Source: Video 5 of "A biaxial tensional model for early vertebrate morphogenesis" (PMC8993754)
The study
The authors build a simple two-dimensional mechanical model of how forces along circular and radial lines of cells could shape the vertebrate embryo, run it as finite-element simulations, and compare it with time-lapse films of living chicken embryos.

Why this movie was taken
It is the living counterpart of a simulation of a circular hole with tension along its edge. It is a time-lapse of a whole chicken embryo, centred on the amniotic sac, whose opening is bordered by a ring of cells; the authors measured the diameter of this opening over time. Single greyscale panel, magnification 0.8X, 60 frames of 512 by 342 pixels. No fluorescent marker, mutant or treatment is mentioned. The frames carry no labels, clock or scale bar; the frame interval, total duration and exact stage of this film are not stated. The oval outline near the centre of the first frame is probably the edge of the opening, but it is not labelled.

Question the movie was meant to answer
How do the size and shape of the amniotic opening behave over time, and with what time course?

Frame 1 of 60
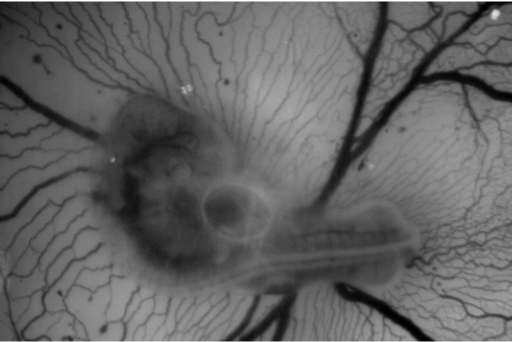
The amnion is enclosing this living chicken embryo, and the job is unfinished: a pale-rimmed oval over the body, somewhat longer than wide, is probably the opening that remains. In chick, folds of ectoderm backed by somatic mesoderm rise around the head, flanks and tail and converge over the back. When they fuse, the inner layer becomes the amnion, a fluid-filled sac around the embryo, and the outer layer the chorion. The smooth, continuous rim fits a ring of cells under tension, but shape alone cannot separate contraction of that ring from pulling or growth of the surrounding membrane. The experiment asks how the opening's diameter and shape change, and so whether a tensed edge can account for its behaviour.

The embryo is already well built, probably about day three. Its head and neck are strongly flexed, the trunk axis runs straight to the tail, and paired swellings near the tail are probably hindlimb buds. Blood absorbs light, so it reveals large vitelline vessels leaving the trunk on both sides and finer branches across the yolk sac, evidence of an established circulation. One still frame shows neither blood flow nor the direction in which the opening is changing.

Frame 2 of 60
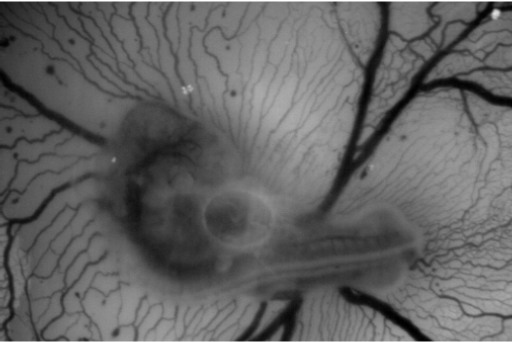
The amniotic opening has not measurably closed over this interval. Its rim keeps nearly the same diameter and is at most slightly rounder, a difference too small to count as a trend. If the rim is under tension, resistance from the surrounding membrane probably almost balances it, or closure is slow compared with one frame.

What did move is the tissue carrying the opening. The head, trunk and rim shift together toward the embryo's lower flank, and the yolk-sac vessels shift too, but unevenly: those beyond the head travel farthest, toward the embryo, while those near the tail barely move. The membrane is therefore deforming as well as drifting, perhaps through settling on the fluid yolk, uneven growth or tension; two frames cannot separate these. The dark tissue framed by the opening also looks different, probably because the body turned or slid beneath the rim. The opening's size and shape must therefore be judged separately from its position.

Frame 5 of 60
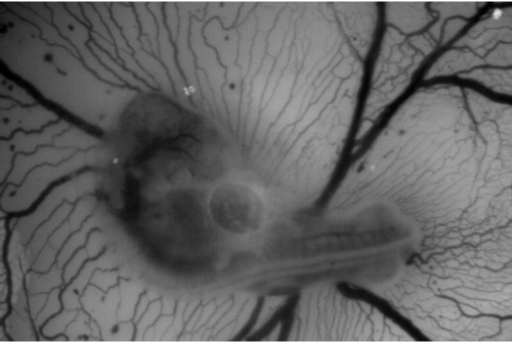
The amniotic folds are now closing over the embryo. The opening shrinks at each step, losing about a seventh of its mean diameter and a quarter of its area, while the body and large vitelline vessels keep almost the same size, so this is real closure. Most of the loss comes in the first step, which a change in tilt could exaggerate. It replaces the near balance of forces I suggested earlier; one interval was probably too short to show the movement.

The rim draws in from several sides and stays smooth as the oval becomes slightly rounder and its long axis swings from near the trunk axis to a more oblique line. That fits tension along the ring of cells: a tensed edge pulls inward and tends to even out its curvature. In other epithelia, actomyosin cables close gaps this way, but the folds could also be advancing through growth or spreading behind the rim, and no marker here shows which.

The head and trunk shift back toward the opposite flank, largely reversing the earlier drift, so that motion was not steady growth. Closure continues regardless, which supports separating it from displacement.

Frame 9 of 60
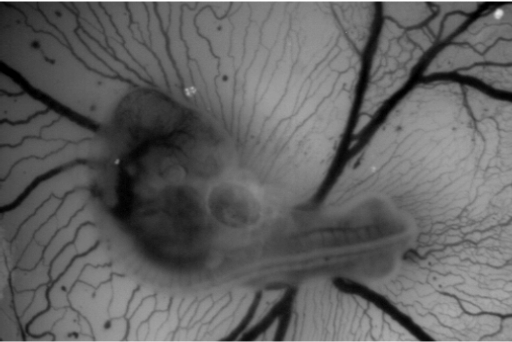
The amniotic opening closes much more slowly over this interval, at about a third of its earlier rate. Its length along the trunk is almost unchanged, while its width across the trunk narrows by perhaps a tenth, about half of it in the last frame. The rim stays smooth but becomes slightly more oval, reversing the small rounding I noted earlier. A uniformly tensed ring in an evenly yielding membrane should tend toward a circle, so the folds are probably meeting unequal resistance or being pulled unequally. The body turning beneath them could also tilt the rim and make it look narrower, so a temporary pause cannot be separated from a lasting slowdown.

The surrounding membrane is not still. The yolk-sac vessels beyond the head move away from it, several times farther than the opening shifts, while those near the tail barely move. They end close to where they lay in the first frame, so this is probably the membrane springing back from the earlier displacement rather than a new pull. The movement lies roughly along the oval's long axis and could still help hold that axis open. Blood-rich tissue in the head darkens more than the yolk-sac vessels do, which could reflect vessel filling, body rotation or focus.

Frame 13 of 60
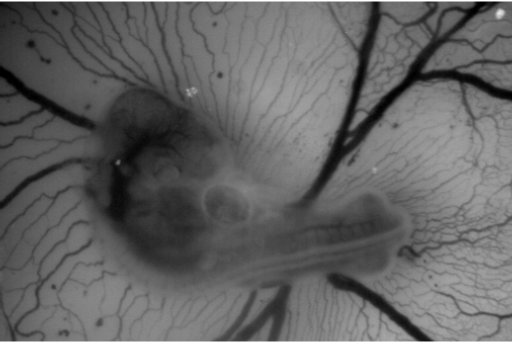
The amniotic folds resume closing, so the slowdown I described was temporary. The opening loses roughly a seventh of both its length and its width, and a quarter of its area, with most of the shortening early in the interval. It stays a smooth oval, still without rounding up, which again suggests that resistance or pulling differs between the two axes.

Closure also looks lopsided. The embryo as a whole shifts headward, somewhat unevenly, and the head-side edge of the opening mostly travels with it. The tail-side edge moves about three times as far, so relative to the body it is the margin doing most of the advancing along the trunk.

The outer yolk sac follows unevenly: the large vitelline vessel beside the trunk moves headward with the embryo at its base, its distal branches go less than half as far in that direction, and the vessels beyond the head go farther than the embryo itself. The membrane between must therefore be shearing or stretching. Closure despite this fits a rim that actively draws inward, though growth or spreading behind the tail-side margin could produce the same asymmetry.

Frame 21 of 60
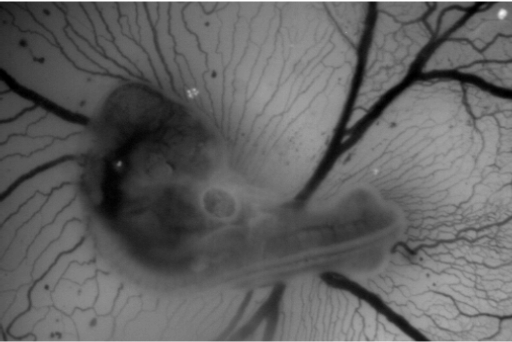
The amniotic folds keep closing, and the opening shrinks almost without changing shape. It loses over a quarter of both its length and its width, and nearly half its area, while the body stays the same size. It remains a tilted oval, still about a fifth longer than wide, with its long axis oblique to the trunk. The mean diameter falls nearly as fast per frame as in the last interval, so I see no lasting slowdown.

A uniformly tensed ring in an evenly yielding membrane should round up, so the persistent oval suggests that something keeps opposing the ring along its long axis, or that another process adds to the ring. In the closing mouse hindbrain neuropore, modelling shows that purse-string contraction alone lowers the aspect ratio and crawling raises it, while the two together keep it (PMC8126771); whether the chick folds work that way is a guess. Relative to the body, which slides slightly headward, both the head-side and tail-side edges now advance, the tail-side edge farther.

Crease-like lines become clearer on the rim's tail and flank sides. The one on the tail side is probably a wrinkle or tension line in a sheet being gathered inward; the arched one on the flank is probably the outline of the forelimb bud beneath. The rim also stands out more, perhaps because its tissue is thickening as the perimeter shrinks.

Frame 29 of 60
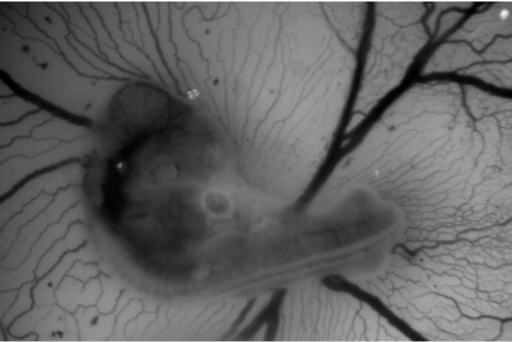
The amniotic ring keeps contracting in proportion: the opening loses about a quarter of both length and width, and somewhat over two fifths of its area, and stays a slightly tilted oval. A tensed rim fits the steady inward movement, but the shape that does not round up still points to unequal resistance or to an added contribution from the folds behind it. The average diameter falls by about a third fewer units per frame than in the last interval, but by a similar fraction, so closure may be slowing as the hole shrinks; these intervals cannot establish its law.

Along the trunk, the tail-side edge does most of the advancing while the head-side edge nearly holds its place relative to the body, so the lopsidedness becomes stronger. The pale border looks broader relative to the hole, probably because rim tissue is being gathered into a shorter perimeter. A passing haze blurs the rim midway, so I place little weight on speed within this interval.

The head shifts slightly tailward beneath the membranes without reopening or visibly distorting the ring.

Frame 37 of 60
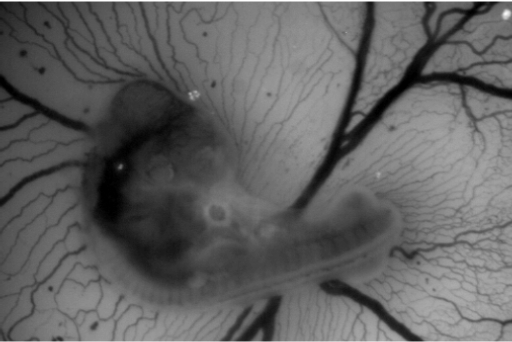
The amniotic ring keeps constricting with little change of shape. The opening loses over a quarter of its diameter and nearly half its area, yet stays a mild oval, perhaps slightly rounder than before. Its diameter shrinks by a little less than in the last interval, so the speed is falling only slowly. A tensed ring can sustain this because the inward force per unit length of rim rises as its radius falls, though fold growth behind the rim remains possible. The pale border now looks wide relative to the hole, consistent with tissue gathering into a shorter perimeter.

The ring also travels toward the embryo's back by about half its own diameter. The flank just beside it moves about as far and the dorsal edge of the trunk less, while the eye and the top of the head barely move. The trunk is therefore probably rolling about its long axis, turning its flank toward us and carrying the ring along. The somites show more of their side and the neural tube lies nearer the trunk's edge, as axial torsion would produce. Closure through this turning suggests the rim draws itself in locally. Haze midway again makes step-by-step speeds unreliable.

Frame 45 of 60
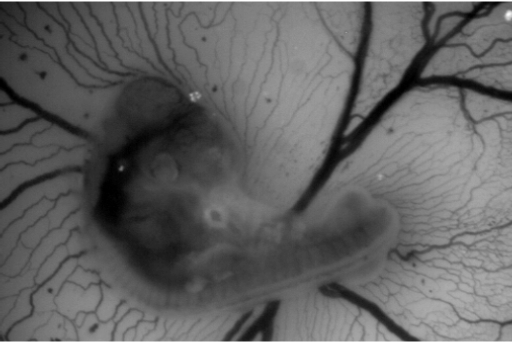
The amniotic ring is still constricting and has reduced the opening to a small remnant. The clear hole loses over a third of its diameter, or about three fifths of its area, while the outer edge of the pale border shrinks much less. The border therefore occupies more of the ring, as expected if rim tissue is thickening inward as its perimeter shortens, although no marker distinguishes this from folds piling up behind it. The loss in diameter is about as large as in the last interval, so closure shows no clear further slowdown.

The hole also looks less smooth and slightly angular, perhaps because crowded tissue buckles unevenly. It is now small enough that blur could contribute. Pale streaks spread on its tail side, perhaps folds in the membrane or tissue at the base of the vitelline vessel.

The top of the head shifts toward the embryo's belly side and the eye follows less far, while the flank keeps turning toward the back; the ring itself moves only a little. Closure thus continues as the body slides beneath it, again favouring forces acting in or near the rim.

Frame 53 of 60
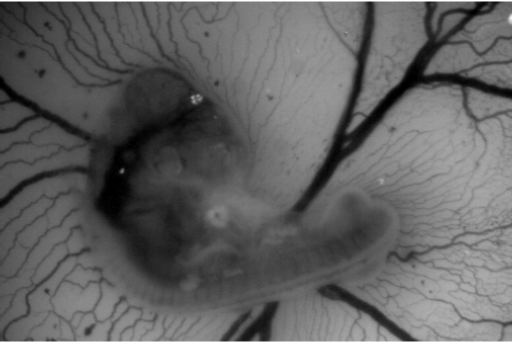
The amniotic folds have nearly met. The ring surrounds only a dark pinpoint, roughly half the hole's previous diameter, while the outer edge of its pale border shrinks only slightly. Rim tissue is therefore filling the opening from the inside, probably by crowding and thickening as its perimeter shortens. The dark centre persists, so I cannot say the folds have fused, and blur makes so small a hole hard to measure.

The loss in diameter is similar to that of the last two intervals, although it is a larger fraction of what remained. Late closure thus looks closer to constant edge speed than to a decay that slows as the hole shrinks. Rising inward pull as curvature tightens, offset by resistance from crowded tissue, could produce this, but fold growth could contribute.

The top of the head continues to shift, with the eye following less, beneath a nearly stationary ring. The membrane therefore appears free to slide over the body, and closure still does not depend on the head's movement.

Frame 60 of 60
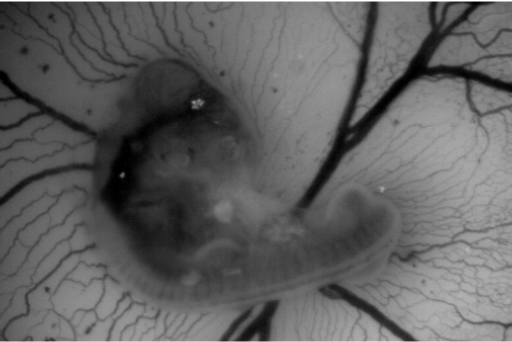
The amniotic opening has closed as far as this film can resolve. The ring's dark centre is still visible at the start of the interval, but about halfway through it disappears, leaving a compact, slightly irregular pale patch that persists to the end. The rim cells have probably met and piled up into a plug, since the patch stays nearly as wide as the earlier border instead of flattening. In chick, the folds unite into a closed amnion inside and a continuous chorion outside around stage HH18, leaving an attachment between them, the sero-amniotic connection (PMC5566219). Fusion itself cannot be seen here, and a hole below the resolution could remain.

Closure shows no long final tail: the edge kept advancing until its sides met, at about half the speed per frame it had while the hole was large. That fits a tensed ring working against resistance, without excluding fold growth.

The patch now shifts toward the embryo's belly side and slightly tailward, in the same direction as the eye and the base of the vitelline vessel, while the top of the head moves somewhat farther. This is mostly shared displacement, so it says little about closure forces.

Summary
The amnion encloses the chick embryo as folds of ectoderm and somatic mesoderm converge into a sheet. A smooth rim of cells, probably under tension, borders the remaining opening. In frame 1 that opening is an oval over the flank, off the dorsal midline. It shrinks, despite a brief slowdown between frames 5 and 9, to about half its starting diameter by frame 21, staying about a fifth longer than wide while its long axis turns oblique to the trunk. It keeps this mildly oval shape as the pale border broadens relative to the hole, probably because rim tissue is crowded into a shorter perimeter. By frame 45 a small, slightly angular hole remains, by frame 53 a dark pinpoint, and around frames 56–57 it disappears into a pale plug. Fusion is likely but not resolved. Meanwhile the head and trunk shift and turn beneath the membranes without reopening the ring. Frames are the only clock here, as the interval is not stated.

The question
The movie answers the size and shape question clearly, and the time course partly. The opening shrinks to closure nearly self-similarly: its length-to-width ratio stays near 1.1–1.3 from frame 1 until the hole is too small to measure well. Mean diameter falls by about 2.5% of its starting value per frame up to frame 21 and about half that afterwards. The later phase is close to linear until closure, better than an exponential, with only mild slowing and no long tail. Absolute speed is unknown, and haze, tilt and the widening border limit precision. A near-linear finish resembles the linear shrinking reported for the simulated tensed hole, but a uniformly tensed ring should also round up, and this one hardly does. Unequal resistance or an added process could explain that: in the mouse hindbrain neuropore, purse-string contraction plus crawling keeps the gap elongated and gives a constant closing rate (PMC8126771). No marker or cut here excludes fold growth.

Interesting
1. The trunk turns during closure. Limb buds flank the midline in frame 1; by frames 45–60 the somites appear in profile, with the neural tube near the trunk's edge. This is probably normal axial torsion (fairly sure). Whether amnion tension aids it is speculation; cutting the rim and tracking somites would test this.

2. The plug persists off the midline, over the flank, at frame 60. In chick the sero-amniotic connection lies over the right side of the embryo, because the head turns to the right (PMC5566219), so the position suits that fate (moderately sure of piled-up tissue, less sure of its fate). Sections, junction and actin staining, and longer imaging would show whether the folds fuse and separate.

3. A blood-dark band in the head deepens and broadens between frames 1 and 45, already clearly by frame 9 and with fluctuations, and more than the yolk-sac vessels darken. It could reflect vessel growth, congestion or bleeding, but head rotation could also superimpose vessels (low confidence in the cause). Fluorescent dextran in the circulation, with fast imaging of flow, would distinguish perfused vessels from stagnant or leaked blood.

